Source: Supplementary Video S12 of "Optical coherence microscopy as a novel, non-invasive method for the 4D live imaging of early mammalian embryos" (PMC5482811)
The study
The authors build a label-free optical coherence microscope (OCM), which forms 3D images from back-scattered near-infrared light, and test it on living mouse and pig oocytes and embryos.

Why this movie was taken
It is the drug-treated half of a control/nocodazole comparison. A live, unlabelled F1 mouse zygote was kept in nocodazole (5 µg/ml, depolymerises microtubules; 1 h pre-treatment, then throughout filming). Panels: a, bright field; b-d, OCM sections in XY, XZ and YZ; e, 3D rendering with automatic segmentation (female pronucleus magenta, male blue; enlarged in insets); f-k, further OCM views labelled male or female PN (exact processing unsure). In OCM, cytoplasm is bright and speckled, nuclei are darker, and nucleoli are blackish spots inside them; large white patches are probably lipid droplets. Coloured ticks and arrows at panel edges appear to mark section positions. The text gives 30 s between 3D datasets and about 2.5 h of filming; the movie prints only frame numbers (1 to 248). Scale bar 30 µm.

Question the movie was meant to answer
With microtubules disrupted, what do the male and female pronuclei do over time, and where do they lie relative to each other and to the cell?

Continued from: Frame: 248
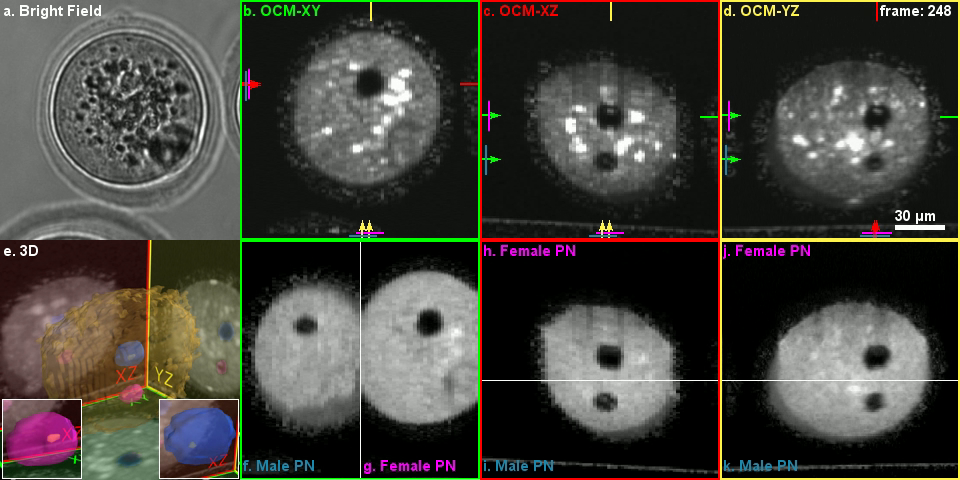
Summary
A fertilised mouse egg encloses each parental genome in a pronucleus, enlarges it by nuclear import, and normally brings the two together using actin and microtubule–dynein transport. Under nocodazole, growth persisted but meeting failed. Times assume 30 s per dataset; the stated 2.5 h would make them about 20% longer. The sex labels conflict, so I name the pronuclei by position: the upper, farther from the dish, became the larger.

At frame 1 both were small and about 35 µm apart. The upper became distinct by frame 20 (10 min), reached about 12 µm across by frame 72 (36 min) and 15 µm by frame 145 (72 min), then slowed to end near 17 µm. The lower reached about 13 µm. The upper made most of the approach, fastest in depth at frames 60–72 (30–36 min). Separation fell to about 22–23 µm at frames 112–116 (56–58 min), widened to about 28 µm by frame 169 (84 min), and ended near 26–27 µm at frame 248 (124 min). Over the whole movie the upper moved from about 30 to 18 µm from the cell centre, while the lower stayed near 24–26 µm apart from a brief excursion to about 20 µm. Lipid droplets kept rearranging, probably through actin-driven stirring. Both envelopes stayed intact.

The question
The movie answers the positional question clearly, but the sex-specific and causal questions only partly. With nocodazole present, both pronuclei formed, grew and drifted, and one centred partly, but they never became apposed. Frames 1, 60 and 112 show partial approach; 128–169 show stalling and retreat; 186–248 show lasting separation. At frame 248 the larger lies near mid-depth but about 16 µm off-centre laterally, with the smaller almost directly beneath it, closer to the cortex; about 12 µm of cytoplasm separates them. In the companion untreated zygote (Video S10) the pronuclei closed from about 60 to 21 µm, leaving only about 5 µm between larger envelopes. Section labels call the larger pronucleus female, but the 3D colours, its size and a possible polar body nearer the smaller one suggest it is the male. One cell per condition, without a microtubule stain, cannot prove that microtubule loss caused the failure, but published groups of nocodazole-treated zygotes also centre incompletely (PMC7864974).

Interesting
The pronuclei grew unequally: final diameters of about 17 and 13 µm imply a two- to threefold volume difference. This could be the usual parental difference, or reflect local supply of import factors and membrane. I am confident of the size gap, not its cause. Parent-specific chromatin marks and an imported fluorescent protein, with and without nocodazole, would test it.

The larger pronucleus moved at about 0.7 µm/min in frames 60–72, nearing the cell centre at about 0.4 µm/min, then stalled. Rigid rotation cannot explain the shortened gap. The rate resembles the actin-driven early phase of male pronuclei, which nocodazole does not slow (PMC7864974), though that phase normally begins at once; residual microtubules remain possible. My confidence is moderate for the burst and low for its mechanism. Imaging actin and microtubules, then adding a formin inhibitor, would discriminate.

Lipid droplets, initially clustered, spread and regrouped around the pronuclei while these barely converged (frames 186–248). Stirring may therefore be separable from directed transport; myosin-Vb-dependent, unorganised flows are known in mouse zygotes (PMC4725770). I am moderately confident, because sections partly follow the pronuclei. Tracking droplets in the full volumes, with and without actin inhibition, would test this.

